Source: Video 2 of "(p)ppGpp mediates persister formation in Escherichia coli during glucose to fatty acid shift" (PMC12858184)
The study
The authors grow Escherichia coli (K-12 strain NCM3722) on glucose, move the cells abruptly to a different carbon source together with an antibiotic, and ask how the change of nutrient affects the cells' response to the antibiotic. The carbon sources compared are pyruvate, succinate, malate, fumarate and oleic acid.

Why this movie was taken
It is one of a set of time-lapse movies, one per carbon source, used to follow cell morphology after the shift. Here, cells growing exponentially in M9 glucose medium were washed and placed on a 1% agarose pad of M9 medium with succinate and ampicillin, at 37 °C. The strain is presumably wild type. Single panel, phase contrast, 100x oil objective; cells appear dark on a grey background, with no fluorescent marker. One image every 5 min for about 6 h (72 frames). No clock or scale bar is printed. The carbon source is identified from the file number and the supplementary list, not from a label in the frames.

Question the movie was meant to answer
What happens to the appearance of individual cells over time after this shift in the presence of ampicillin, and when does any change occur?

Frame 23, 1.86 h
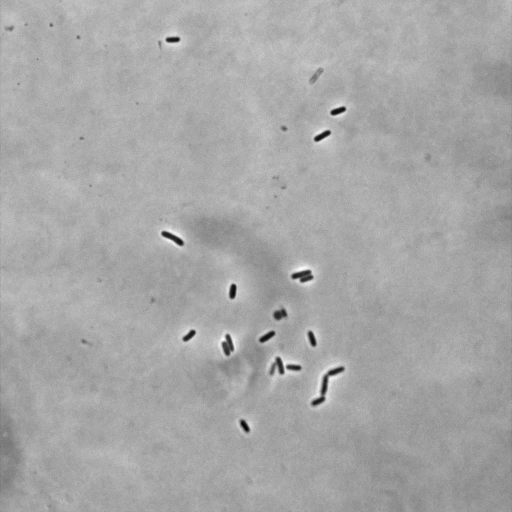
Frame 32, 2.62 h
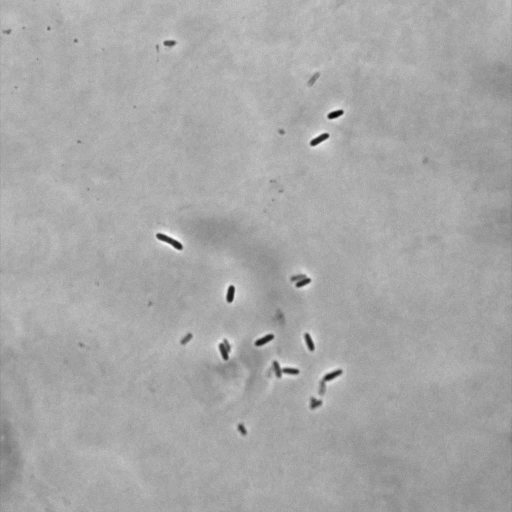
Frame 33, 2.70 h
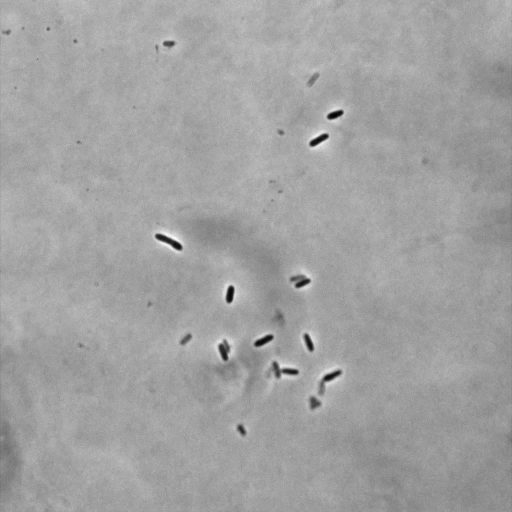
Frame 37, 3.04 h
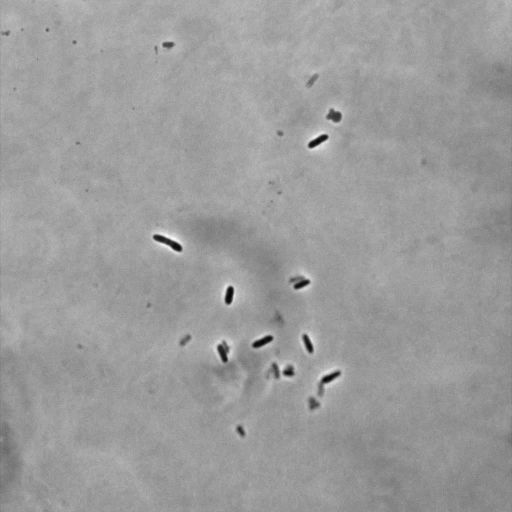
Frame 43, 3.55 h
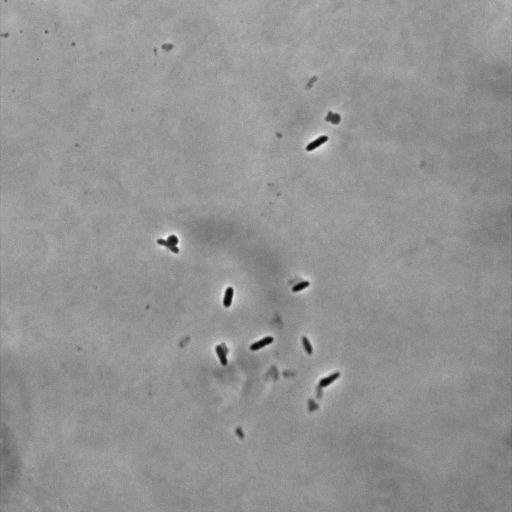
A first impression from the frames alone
Failure mode shifts with time and cell width: early cells mostly pale in place, later and wider cells mostly bulge or become lobed while still dark. Seen: most of the roughly twelve cells failing by 2.62 h fade or become rod-shaped ghosts (topmost long rod, trio cells, chain middle cell, upper-pair long cell, left isolated rod). Clear lobes or a rounded body appear in only about three. From 2.96 h most failures involve dark lobes or protrusions (upper isolated rod, horizontal trio cell, long bent rod, lower rod of the upper group, upper-pair survivor, two central rods). The late rod noted as not widening, above the chain, tapers and fades without a bulge. Inference: slow growth under partial penicillin-binding protein inhibition may remodel the wall over hours, so the same drug ends in leakage through small defects early and in large breaches later. Larger radius also raises hoop stress at a given turgor (established mechanics). The background explains neither the shift nor the link with width. Cell numbers are small.

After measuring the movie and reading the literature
Late-dying cells bulge slightly more; width explains nothing
When E. coli died in ampicillin on succinate, 7 of 10 late-failing cells showed a bulge against 2 of 11 early ones, but the difference fades under stricter scoring, width does not explain it, and imaging every five minutes may miss short bulges.

The decisive tests could not be run: faster imaging, replicate succinate movies and an independent blind scorer. What follows is one movie of 21 scored cells.

After the shift from glucose to succinate with ampicillin, cells grow and then fail between about 1.7 and 4.5 h. Of 14 cells whose width could be measured, 9 widened by at least 0.4 px. Some pale within one interval and leave a ghost; others push out a dark lobe first.

The first reader's count is broadly right by eye: bulges in 2 of 11 cells failing by 2.7 h and 7 of 10 failing after 2.9 h (Fisher p 0.008-0.03). It is fragile. The cut-off came from the same data. Relabelled, shuffled strips gave the same nine bulgers, though I already knew the cells. Counting only abrupt lobes gives 2 of 11 against 5 of 10 (p 0.18); isolated cells give 1 of 5 against 5 of 6 (p 0.08); both limits together give 1 of 5 against 3 of 6 (p 0.55). A fixed shape score finds no trend (AUC 0.54).

Width fails more clearly. Late cells are wider because they grew longer, width and time correlate at rho 0.86, and width adds nothing once time is controlled. By shape score, bulging fumarate cells lean narrower and malate shows no difference.

None of the four other movies shows the time shift significantly. Fumarate and pyruvate lean the same way; malate does not, and its cells bulge within 5-10 min. Pooled ranks over four movies give p 0.004-0.007, but 0.04-0.10 without succinate. Oleic acid shows no lysis in sampled frames.

Bulges are often brief: 6 of 12 malate lobes lasted one frame, and several cells then left rod-like ghosts. Ghost shape does not significantly separate bulged from faded cells in succinate, malate or fumarate, although succinate leans towards rounder ghosts after bulging. PMC8372035 reports bulge lifetimes near 100 s. A rod ghost at 5 min sampling therefore does not show that the cell never bulged. But whether early ghosts bulged is inferred, and one late cell fades gradually with no lobe.

The paper reports lysis at 1-4 h without scoring modes in the text passages, four figures and supplement I viewed. I conclude: known bulge-then-lysis, undersampled; a small time effect is possible, a width effect unsupported, and wall remodelling untested.

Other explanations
Probabilities overlap.
1. Real shift with time, about 15%. For: 2 of 11 against 7 of 10 by eye; in fumarate no scored cell first failing from frame 15 on pales without a lobe or small blob; within-movie permutation over four movies p 0.004-0.007. Against: without succinate p 0.04-0.10; abrupt-only and isolated-only counts lose significance; shape score null; malate cells bulge within 5-10 min. Wall remodelling as the cause is untested.
2. Width sets the mode (hoop stress), about 4%. For: late cells are wider; 9 of 14 cells widened by at least 0.4 px. Against: nothing left once time is controlled; null or reversed in fumarate and malate; in PMC8372035 widening enlarged bulges without changing susceptibility to lysis.
3. Time trend is chance or scoring of gradual protrusions and touching cells, about 40%; compatible with the best explanation. For: checks. Against: the four-movie permutation.
4. Focus or illumination artefact, about 3%: jumps fall at frames 4-5 and 59-64, outside frames 22-58, and neighbouring cells in one frame look different.

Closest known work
Nearest: PMC8372035 (passages opened). Same: E. coli beta-lactam bulging (cephalexin, also ampicillin), short bulge lifetimes, effect of width. It removed from its data cells that bulged and lysed within one time step. Differs: no carbon shift, no early-versus-late comparison. What is left as new is only an unreplicated hint that late cells more often show a visible bulge.
PMC10333910 (passages opened): lysis probability rises with elongation; bulging to lysis is short. Timing, not appearance.
PMC9927147 (passages opened): ampicillin lysis or membrane disruption depending on dose and elongation rate; no trend of bulging with time or width in the passages read.
PMC11575164 (passages opened): same laboratory; lysis versus killing without lysis after nutrient shift.

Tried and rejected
First segmentation returned nothing, redone. Self-detecting event finder misfired (it gave fumarate bulgers narrower, p 0.03, not relied on) and was replaced by a shape score at frames fixed by eye. Lifetime rising with onset: not found (rho 0.14). Length as predictor: no (AUC 0.46 succinate, 0.46 fumarate, 0.68 malate p 0.26). Ghost shape as a record of earlier bulging: no significant difference in any movie. FWHM for touching cells discarded and cell 5 unmeasured; values for 17b and 26b used only once their neighbour had paled.

